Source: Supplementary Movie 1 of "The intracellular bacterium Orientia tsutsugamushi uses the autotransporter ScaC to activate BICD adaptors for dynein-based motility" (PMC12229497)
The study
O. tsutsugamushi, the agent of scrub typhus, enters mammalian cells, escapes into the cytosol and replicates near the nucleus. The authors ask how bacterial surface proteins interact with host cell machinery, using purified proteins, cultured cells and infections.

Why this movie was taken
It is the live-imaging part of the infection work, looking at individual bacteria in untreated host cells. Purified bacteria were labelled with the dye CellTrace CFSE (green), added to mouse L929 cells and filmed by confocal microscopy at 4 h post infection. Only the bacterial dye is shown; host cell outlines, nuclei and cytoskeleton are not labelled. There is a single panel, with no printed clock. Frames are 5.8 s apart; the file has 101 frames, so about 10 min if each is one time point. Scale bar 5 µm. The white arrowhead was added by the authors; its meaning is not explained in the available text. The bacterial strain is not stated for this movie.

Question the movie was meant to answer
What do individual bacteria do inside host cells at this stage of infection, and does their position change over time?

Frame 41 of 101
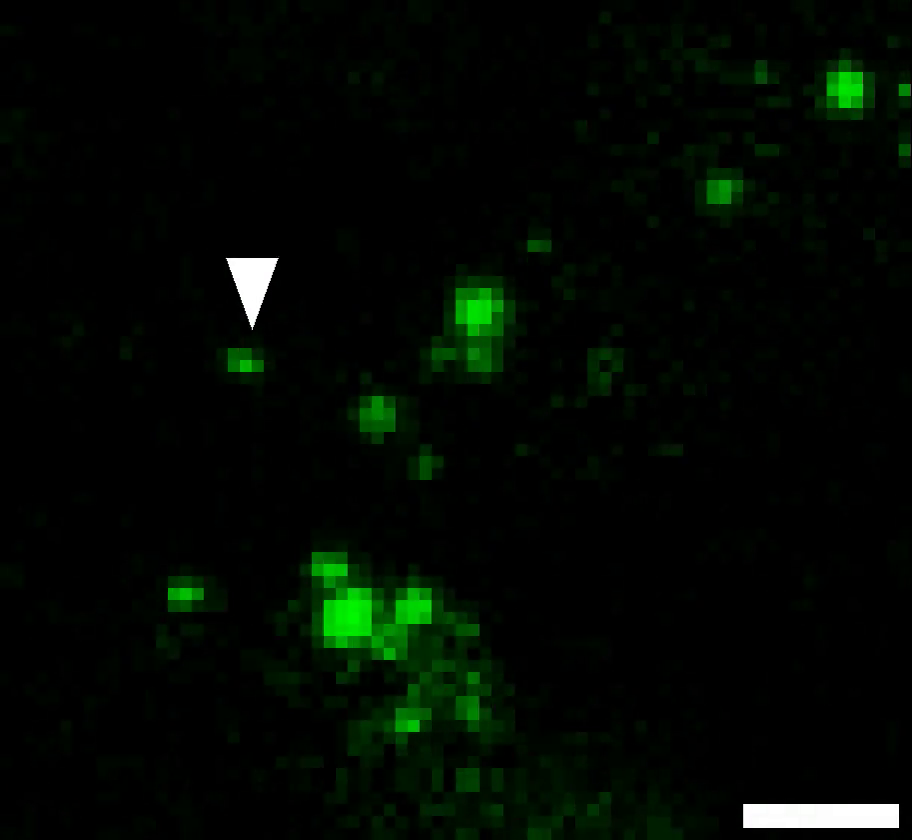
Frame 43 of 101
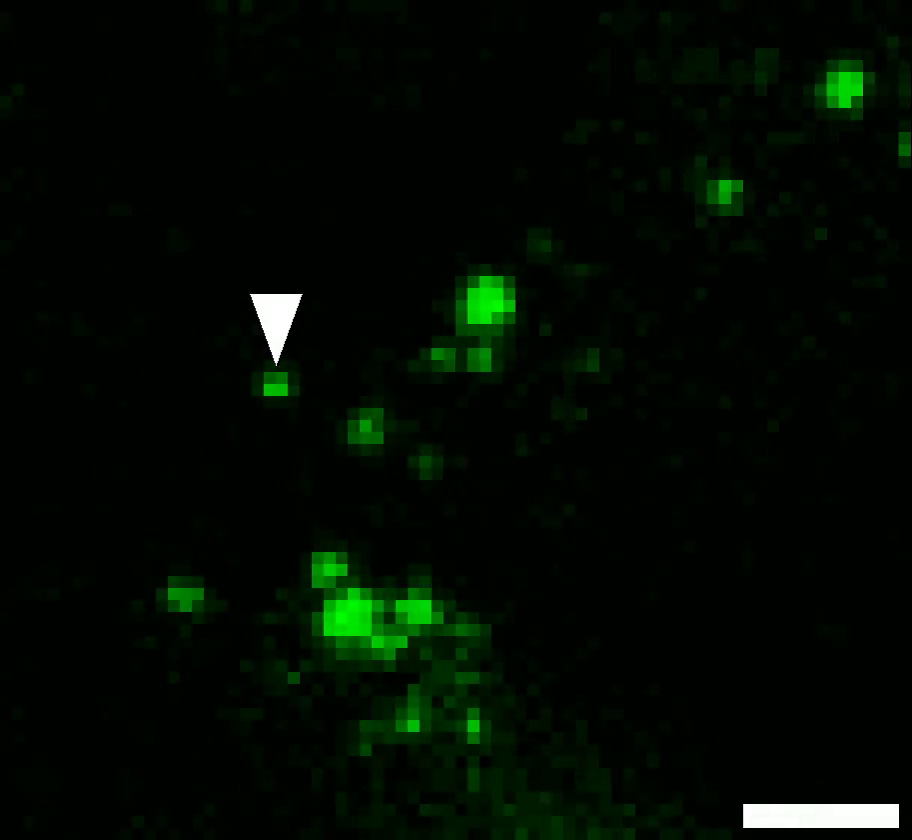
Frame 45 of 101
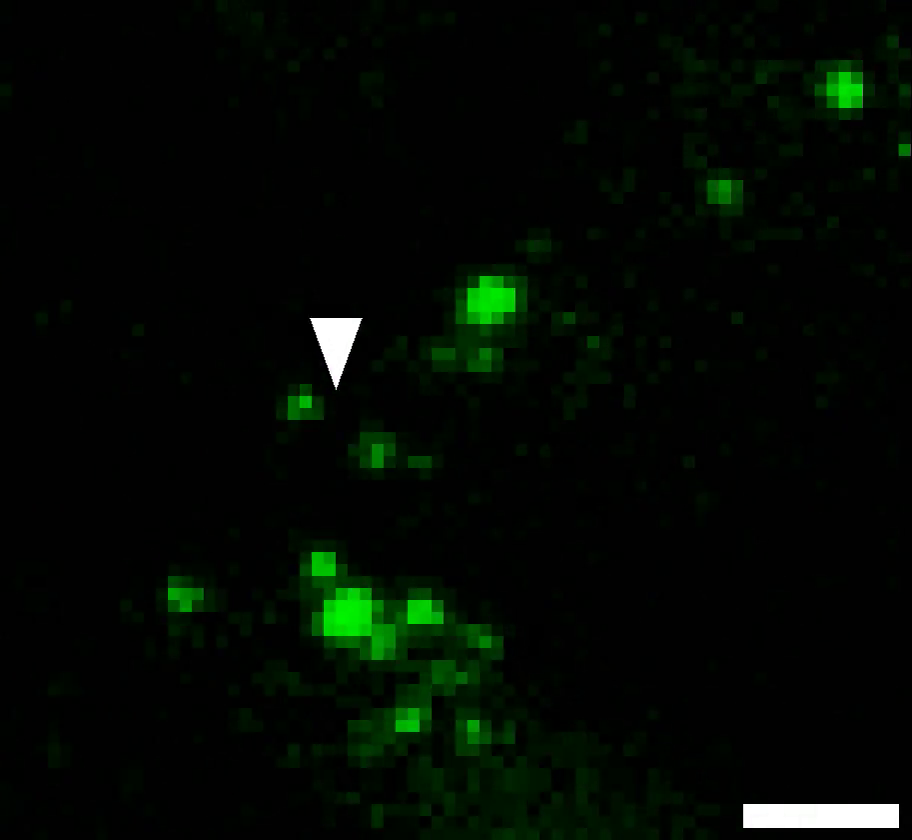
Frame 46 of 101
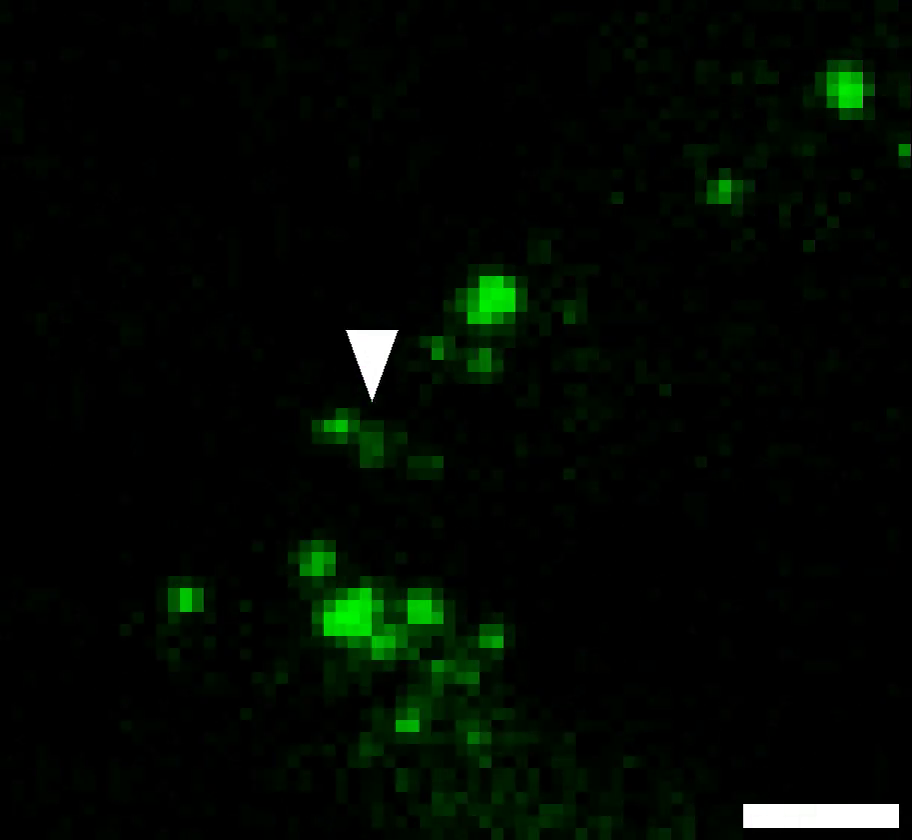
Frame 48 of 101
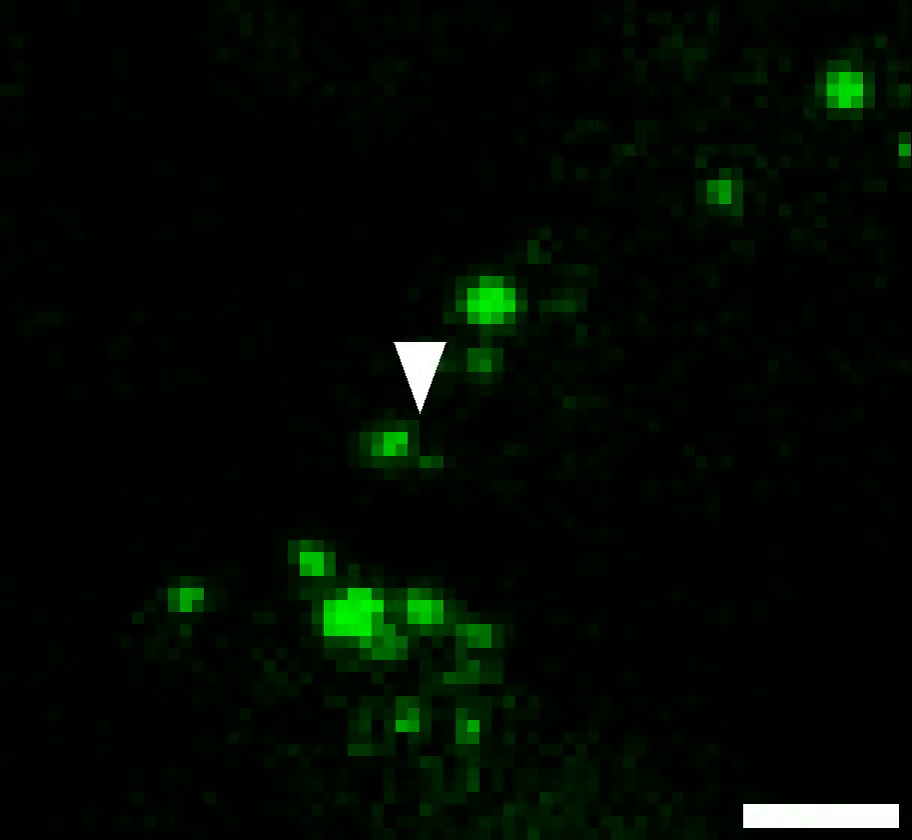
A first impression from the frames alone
One bacterium switches abruptly from confined wandering to a sustained one-way run while its neighbours linger. Seen: for about 4 min the arrowheaded bacterium wanders and reverses within about 2 µm. It then travels nearly 9 µm in about 64 s, mostly at 0.1-0.2 µm/s, without an evident reversal. The central, outermost and brightest cluster bacteria barely move meanwhile. Known: earlier work links Orientia transport to microtubules and dynein. Inference: the switch is all-or-none in a single bacterium, which suggests that motor engagement is rare and limiting at 4 h, rather than all bacteria being weakly driven. What triggers it is not visible.

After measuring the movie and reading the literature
One bacterium waits, runs, pauses, runs again
Inside a mouse cell, one scrub-typhus bacterium jiggles in place for four minutes, travels about 9 µm in one direction in about a minute, stops for over three minutes and makes a shorter run; the source paper already reports such "occasional" long movements and plots 69 of them.

What cannot be tested comes first. There is one movie, one channel and no perturbation, so motor, microtubule, direction and trigger are not visible. The claim kept is narrow: 1 of 12 tracked bacteria in this movie switches from confined wandering to a one-way run.

That event is real. For four minutes the bacterium wandered within about 2 µm. Between frames 41 and 52 it moved 8.7 µm in 64 s with straightness 0.95 and no backward step, averaging 0.14 µm/s. References moved 0.02-0.53 µm. Neither resampling its earlier steps nor permuting all of them produced such a displacement in 20,000 trials. It passes another bacterium in frames 46-49. A kymograph along its path shows one continuous line there, and its profile stays narrower than the bystander's. Its fitted flux dips in some frames and overlaps the bystander's, so brightness does not help.

Several measurements narrow the story. The bacterium pauses about three minutes and then makes a second run of 2.2 µm at about half the speed. Before the first run, 5 of 40 steps were already as fast as 0.1 µm/s. Neighbours shift up to about 1.7 µm, and the one it passes does so with straightness 0.78. Its signal doubles at frame 41, probably because it came into focus. Simulated localisation error is too small to explain the earlier wandering, but movement out of plane at onset is not excluded.

Intermittent microtubule-motor transport, probably dynein, is the likeliest explanation, by inference from the paper's day-2 nocodazole and knockout data. A vacuole-enclosed bacterium or a kinesin run is possible. "Rare and limiting" is only partly supported: runs are rare, but what limits them is untested. Strict "all-or-none" is not well supported. Vesicle work indicates that pauses can be motor-driven.

The source paper already reports the finding: occasional processive movements of about 2-20 µm at 4 h, averaging 0.09 µm/s, infrequent, citing this movie. Supplementary Figure 6 plots 69 runs and shows kymographs with dwells, runs and stops. This run falls inside those distributions. Pause-and-run motion is also known for vesicles and adenovirus.

What remains is a detail from one bacterium: in equal windows the pause is tighter than the first dwell, 0.15 against 0.40 µm, with overlapping ranges. Measuring dwells and pauses in the authors' 69 runs, with a live nocodazole control, would test whether it is general.

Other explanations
1. Joined tracks of two bacteria. For: overlap in frames 46-49, flux dips, overlapping brightness. Against: continuous line through the crossing, narrower profile before and after than the bystander, most of the distance is outside the overlap. About 4%.
2. Stage drift or whole-cell movement. Against: references 0.02-0.53 µm. Under 1%. Local flow or contraction: neighbours shift at most about 1.7 µm in the same window length, against 8.74. About 5%.
3. Diffusive excursion. Against: 0 of 20,000 in both nulls. About 1%.
4. Bacterium still inside a host vesicle moved by host motors. No vacuole marker, not testable. About 15%, overlapping the best explanation.
5. Focus change creates the apparent onset. For: signal doubles at frame 41. Against: simulated localisation error at the dim level is only 0.14 µm 2D, while observed pre-run scatter is about 0.4-0.5 µm, and position stayed within about 2 µm for 4 min. Cannot explain the run; about 10% that it distorts the onset.
6. Kinesin-driven outward run. No nucleus label; about 15%.

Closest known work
PMC12229497 (source, opened): nearest; same movie, rare processive runs with lengths, speeds and kymographs. Left over: only the dwell and pause description of one bacterium.
PMC5073074 (opened, keyword passages): live-dye imaging of Orientia, CFSE included, and "rapid motility" with SYTO9; no state analysis in those passages.
PMC10493369 (opened, passages): review citing Kim 2001 (PMC97908, not open, not read) for microtubule and dynein movement to the MTOC.
PMC12937800 (opened, passages): vesicles alternate runs and pauses; pauses are active, and fewer engaged motors give slower runs and longer pauses. Same kind of motion, different cargo.
PMC3185697 (opened, passages): adenovirus tracks divide into confined, drifting and directed motions; dynactin interference lowers directed runs. Same states, small fast cargo.
PMC2789326 (opened, passages): few bound motors with stochastic binding reproduce adenovirus runs; balanced motors leave cargo confined.
PMC10662051 (search abstract only): DDB plus kinesin-3 vesicles show runs, pauses and reversals.
PMC10844605 (search abstract only): Shigella recruits dynein and adaptors for vacuole uncoating.

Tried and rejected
- Drift; repeated frames; diffusive excursion.
- Identity swap: three-peak fits, widths, path kymograph. Brightness was not decisive.
- Localisation error as the source of pre-run wandering: simulated, too small. This corrects my earlier statement that poor focus inflates it much.
- Static neighbours: rejected, several move 1-2 µm.
- Signal rise at onset as motor arrival: rejected, only bacterial dye is shown.
- Kim 2001 full text not available; PMC9226355 had no match for the motility terms.

